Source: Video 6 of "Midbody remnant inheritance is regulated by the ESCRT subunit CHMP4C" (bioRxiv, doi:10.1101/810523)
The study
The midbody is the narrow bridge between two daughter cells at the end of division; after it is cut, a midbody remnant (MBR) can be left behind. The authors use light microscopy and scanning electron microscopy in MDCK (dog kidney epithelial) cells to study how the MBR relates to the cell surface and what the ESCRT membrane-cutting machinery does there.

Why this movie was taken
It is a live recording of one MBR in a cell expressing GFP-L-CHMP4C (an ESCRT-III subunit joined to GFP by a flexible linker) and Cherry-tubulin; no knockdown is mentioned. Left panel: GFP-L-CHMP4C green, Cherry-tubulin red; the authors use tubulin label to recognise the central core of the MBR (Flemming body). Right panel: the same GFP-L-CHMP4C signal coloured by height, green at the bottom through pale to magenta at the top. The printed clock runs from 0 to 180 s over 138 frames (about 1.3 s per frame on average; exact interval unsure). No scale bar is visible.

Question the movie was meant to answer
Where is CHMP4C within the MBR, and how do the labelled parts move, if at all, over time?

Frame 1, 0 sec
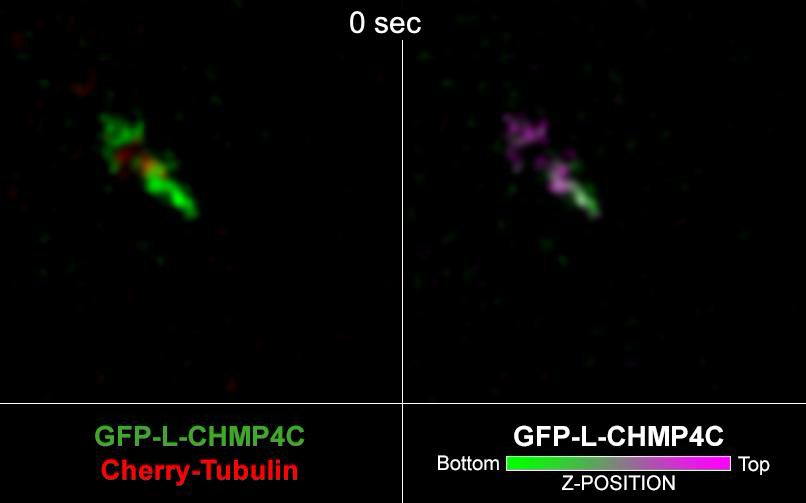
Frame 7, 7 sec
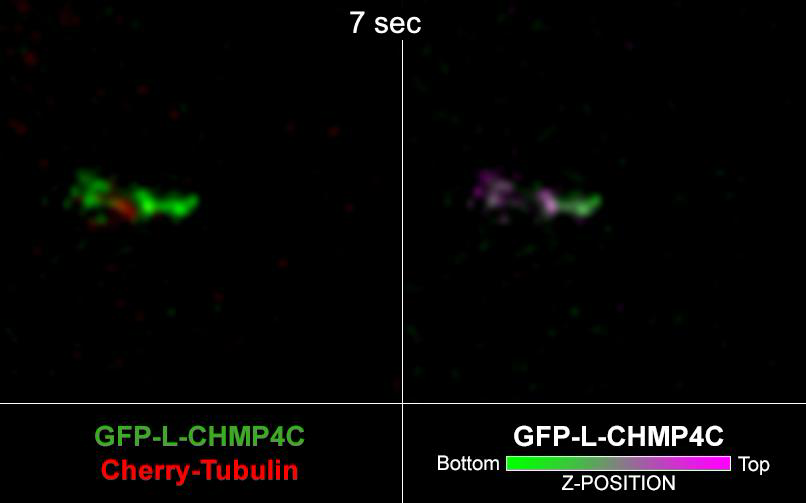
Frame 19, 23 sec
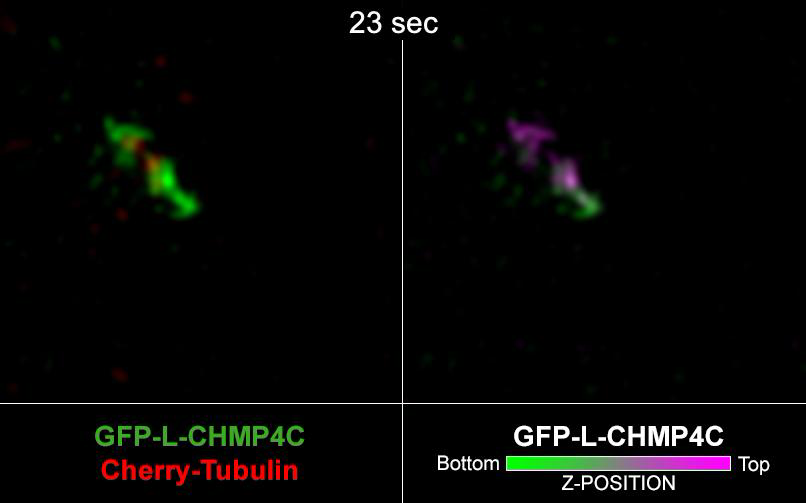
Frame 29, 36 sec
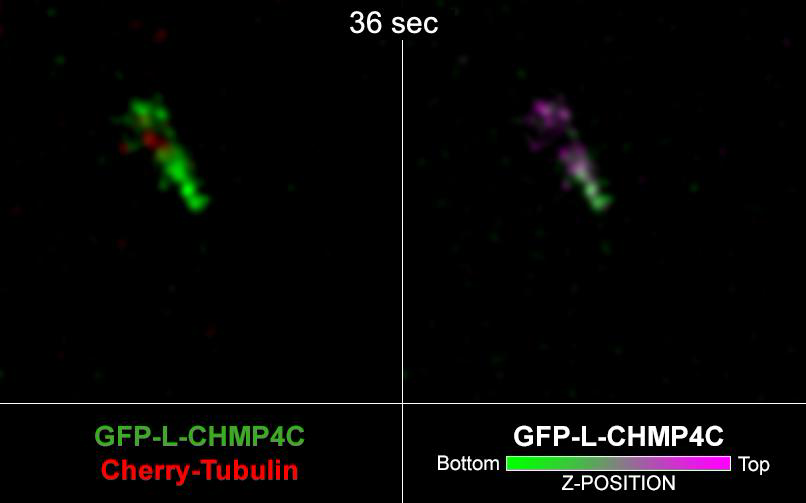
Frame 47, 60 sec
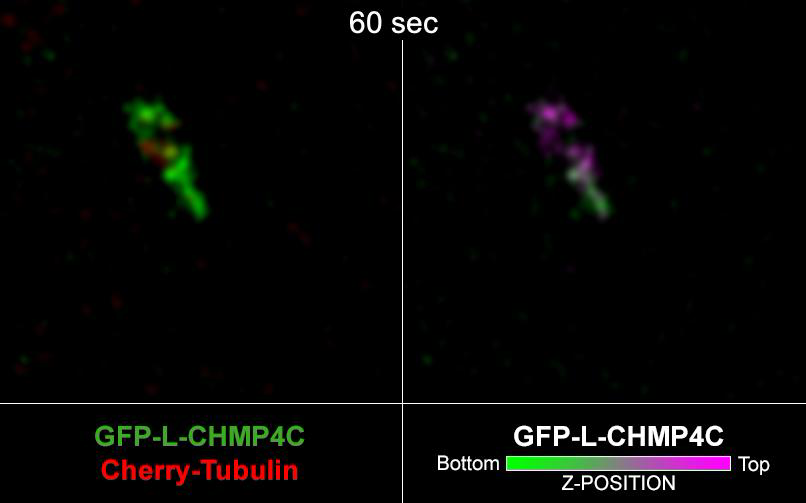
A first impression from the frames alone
A third CHMP4C pool sits at the anchored tip of the stalk, apart from the two pools flanking the tubulin core. Frames show CHMP4C on both flanks of the tubulin core plus a compact bright spot at the lowest, nearly immobile end, set off by a dimmer neck. It recurs in very different orientations (35, 74, 86, 111, 144, 153 and 180 s), so one viewing angle does not explain it. In dividing cells ESCRT-III forms rim rings and then extends to the constriction or cut site. Inference: the tip pool could be an ESCRT-III assembly parked at a second, unexecuted cut site that keeps the remnant joined to the cell. No membrane is labelled, and a stalk turning down toward the cell would also look brighter end-on.

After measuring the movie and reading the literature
Membrane-cutting protein fills the remnant's anchored stalk
In this recording of one remnant of cell division, the membrane-cutting protein CHMP4C forms a third pool running down the stalk to its anchored foot, which is the extra stalk pool the paper itself describes, draws and counts.

When an epithelial cell finishes dividing, one arm of the midbody is cut and the remnant may stay on the cell, held by the other arm. The question was whether CHMP4C has a third pool at the anchored end of that arm, beyond the rims beside the tubulin core.

This is one remnant, with no membrane label, no cut and no perturbation, so only the position and motion of the pool can be tested.

The third pool is there. Along the remnant's axis CHMP4C has three maxima, with tubulin between the outer two. A dimmer neck separates the stalk from the near rim (201, 158, 194); both sides exceed the neck in 71% of 138 frames and in 14 of 14 time blocks. A no-neck null passes the depth test in 31% of frames against 71% for the real data. The neck does not depend on projected length. The outer pool moves little (rms 10 px against 41 and 87 px for the rims) and is coloured lower than the near rim in every frame.

The word 'spot' does not hold. Mid-stalk is 94% as bright as the tip, the tip wins in only 64% of frames, and aligning on the near rim turns the stalk into a plateau with no tip peak. This is a filament down the stalk. The images were deconvolved, so single beads should not be trusted.

None of this is new. The paper says most remnants carry an extra ESCRT pool, as a cone, filament or dot, on the stalk side near the plasma membrane, and that in this movie it stays immobile while the rims circle. Figure 5F is made from this recording and shows the stalk labelled to its tip. Figure 4 counts such remnants for two fusion and five endogenous proteins, and Figure 5A-E places the pool on the connection by electron microscopy. In Video 4 a dot appears at 12 of 12 angles of one remnant; Video 5 shows no consistent dot.

A parked assembly at an unexecuted second cut is the authors' own line of thought. Knockdown of CHMP4C loses remnants and two mutants do not rescue. One result limits the stronger form of the idea: those mutants show the same uneven pattern in the remnants that are left, so the pool alone does not keep a remnant attached. The place of the pool is supported; its function is not tested by this movie. What this check adds is a few numbers on a published picture.

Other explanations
1. Tilt or end-on brightening of an evenly coated stalk. Against: no correlation with projected length, neck in all orientation sectors, though some hold only 1-5 frames. A constant bend at the base cannot be tested from a projection. About 0.1 as the full cause of the neck and outer pool.
2. One continuous filament with no distinct tip assembly. For: plateau when aligned on the near rim, tip > mid in only 64% of frames. Against: slightly brighter tip when aligned on the tip, but that alignment favours a tip peak. About 0.7; this narrows the first reader's 'compact spot'.
3. Motion blur or deconvolution making beads. For: the tip moves least, Huygens used. Against as cause of the neck: the near rim moves more than the neck does and is still brighter. About 0.1 for the neck, higher for single beads.
4. Overexpression artefact. Against: five endogenous ESCRT proteins are uneven in most remnants. About 0.05.

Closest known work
Nearest: the source preprint 10.1101/810523 (opened; text read in parts): same recording, same pool, same proposal. Left as new: only the measured neck, the near-uniform stalk brightness and the three-step motion, all numbers on a published picture. Its iScience 2020 version was not opened, only cited in PMC8361273 (opened in part; a CLEM protocol, no ESCRT result in the passages returned). PMC7873843 (opened in part): same group's review, stalk from the uncut arm contains ESCRT including CHMP4C; no profile. PMC4901327 (opened in part): helical spirals between dark zone and abscission site, in dividing cells rather than remnants. PMC7680848 (opened in part): review describing IST1 spirals narrowing to the abscission site (Goliand 2018, not opened). PMC7176721 (opened in part): ESCRT at midbody then abscission site in HeLa, where a second cut usually frees the remnant.

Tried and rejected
Tilt: tested, not sufficient. Noise: no-neck null 31% against 71%. Alignment bias: near-rim alignment keeps the neck but removes the tip peak, so the tip-spot claim was narrowed. Frame dependence: repeated in 14 blocks. Saturation, duplicates, bleaching: too small to matter (the saturation count in a check was contaminated by the printed labels). The 'two proximal peaks in 129 frames' count was dropped because it has no null. One script failed on empty windows and was rerun.

